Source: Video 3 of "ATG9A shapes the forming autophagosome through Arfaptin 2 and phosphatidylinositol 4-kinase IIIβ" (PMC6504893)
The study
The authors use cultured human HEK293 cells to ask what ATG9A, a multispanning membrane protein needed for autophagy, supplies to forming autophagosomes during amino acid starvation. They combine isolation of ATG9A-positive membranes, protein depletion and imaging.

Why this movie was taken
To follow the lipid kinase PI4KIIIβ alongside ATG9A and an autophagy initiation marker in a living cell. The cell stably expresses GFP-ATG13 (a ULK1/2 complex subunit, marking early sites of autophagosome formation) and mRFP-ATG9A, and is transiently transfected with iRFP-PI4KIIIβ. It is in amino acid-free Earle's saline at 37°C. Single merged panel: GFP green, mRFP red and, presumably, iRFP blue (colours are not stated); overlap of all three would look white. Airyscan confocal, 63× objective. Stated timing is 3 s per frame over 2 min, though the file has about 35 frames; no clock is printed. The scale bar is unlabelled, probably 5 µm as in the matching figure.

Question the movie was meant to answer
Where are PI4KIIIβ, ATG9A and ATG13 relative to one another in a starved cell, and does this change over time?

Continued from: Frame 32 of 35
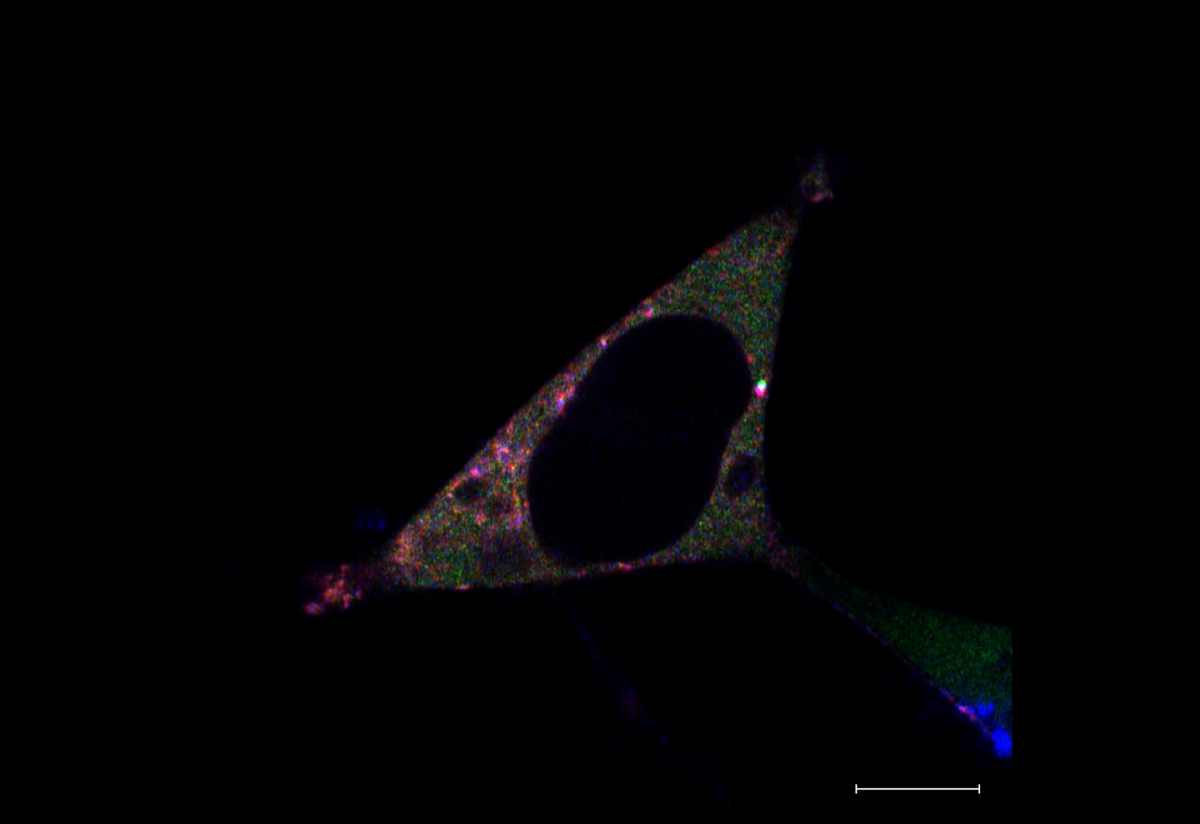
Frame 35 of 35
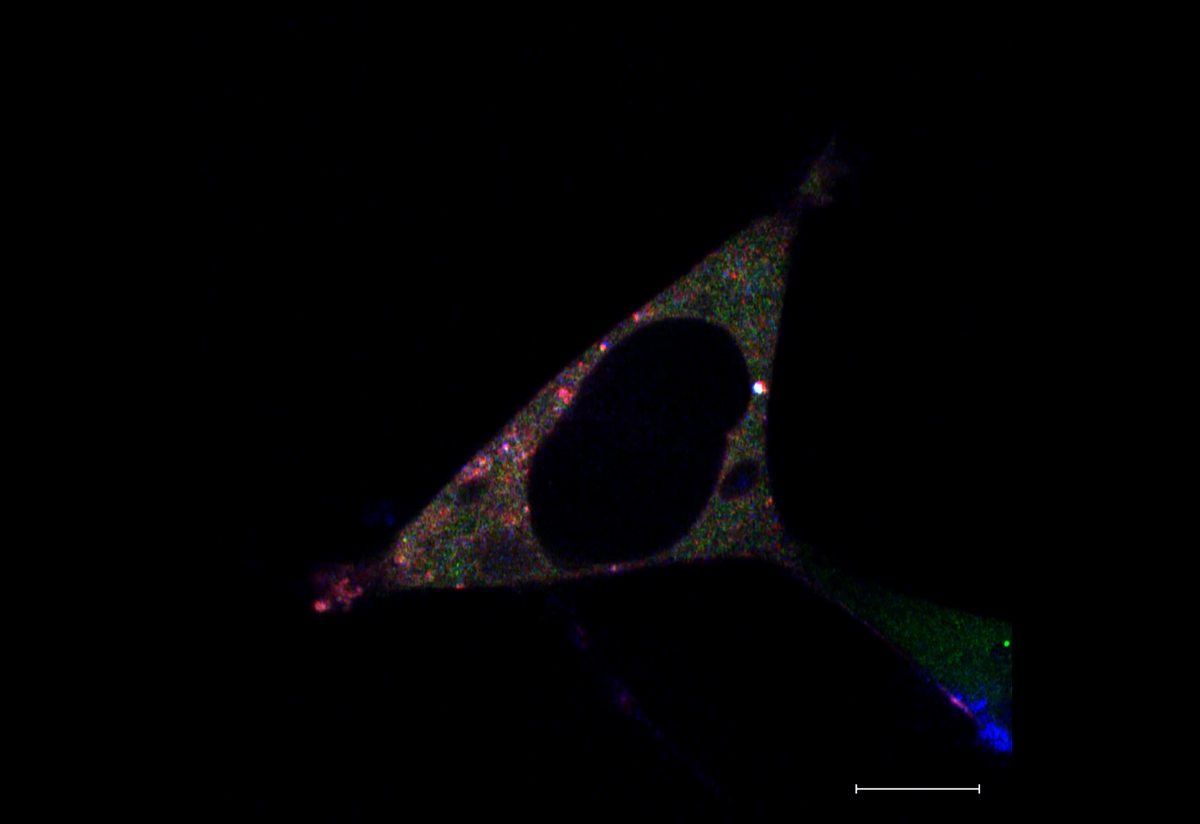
ATG9A, PI4KIIIβ and ATG13 now stay together at the bright spot in the thin far-side cytoplasm for about 9 s, giving the persistence that one frame could not. PI4KIIIβ switches from one side of ATG9A to the other between successive frames, ATG13 overlaps first one and then the other, and finally all three nearly coincide. Such rapid reshuffling within a fraction of a micrometre fits one structure jiggling between channel exposures better than three proteins repeatedly separating, though tightly docked membranes remain possible. ATG13's strong, sustained signal makes an initiation site plausible, probably tethered, but it does not visibly grow.

Along the opposite side of the nucleus, a cluster of all three becomes mainly ATG9A within about 3 s, while the small ring is no longer distinct. The neighbouring cell shows a compact ATG13 punctum, but its low PI4KIIIβ and ATG9A signals prevent a useful comparison. Overall, the movie supports recurrent, mostly brief meetings with occasional longer ones; it does not show kinase delivery or PI4P production.

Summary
Starvation normally releases the ULK complex, including ATG13, to start autophagosomes near the ER, and ATG9A vesicles visit those sites. In this already starved cell, most ATG13 stays dispersed, while ATG9A puncta exchange within seconds, especially in the cytoplasm along one side of the nucleus. PI4KIIIβ is mostly diffuse or grainy, but its distinct puncta nearly always lie on or near ATG9A.

Times assume 3 s per frame. Around 30–45 s, a spot against the nucleus carries ATG9A and PI4KIIIβ, with fluctuating ATG13. By about 54 s, all three converge brightly beneath the nucleus. ATG13 is strong there for only about 10 s and has largely gone by 69 s, while ATG9A and PI4KIIIβ stay together; ATG13 returns for one frame near 81 s, then the structure moves off and is lost by about 90 s. A new three-marker spot appears on the nucleus's far side at about 93 s and lasts to the end, about 102 s. No ATG13 assembly visibly grows once it has appeared. The system shows a fairly durable ATG9A–PI4KIIIβ pairing that ATG13 meets repeatedly and mostly briefly, although vesicles leaving the thin optical section would also look brief.

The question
The movie answers this partly. PI4KIIIβ and ATG9A share, or closely adjoin, a subset of puncta, and ATG13 joins some of them. About 60% of distinct PI4KIIIβ puncta have ATG9A close by in the same frame and over 80% in the next frame, against under 10% by chance. Side-by-side signals that swap sides are therefore mostly single structures moving between channel exposures, and single frames understate the sharing; docked membranes remain possible at individual spots. Frames 11–16 show the perinuclear site, frames 19–22 the spot beneath the nucleus, and frames 32–35 the clearest three-marker spot. The relationship changes over time: between frames 22 and 24, ATG13 fades while ATG9A and PI4KIIIβ remain together. In similar starved HEK293 cells, about half of ATG13 particles emerged clearly next to ATG9 vesicles (PMC4987534), which fits contact without permanent merging. One overexpressing cell, without a fed control, cannot show that starvation causes these meetings, that ATG9A delivers the kinase, or that PI4P is made.

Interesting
1. The cell's narrow tip keeps remodelling ATG9A-rich membranes, with some PI4KIIIβ signal (frames 1–35). They could be endosomes or folded plasma membrane serving local trafficking. The enrichment is clear; its identity is not. Endogenous staining with endosomal and plasma-membrane markers would test this.

2. The two brightest three-marker spots both lie in thin cytoplasm against the nucleus (frames 19 and 35). Perinuclear ER might tether them, or confinement might simply keep them in focus. Confidence is low with two examples. Fast volumetric imaging with ER and nuclear-envelope markers, using simultaneous channels, could distinguish these.

3. PI4KIIIβ signal at the neighbouring cell's edge climbs steadily to about three times its starting level (mainly frames 13–31), with some ATG9A beside it from about frame 22. It could be recruitment to a membrane protrusion, or another strongly transfected cell moving into the optical section; I favour the latter weakly. Volumetric imaging with a membrane dye and an iRFP-only control would help separate these.

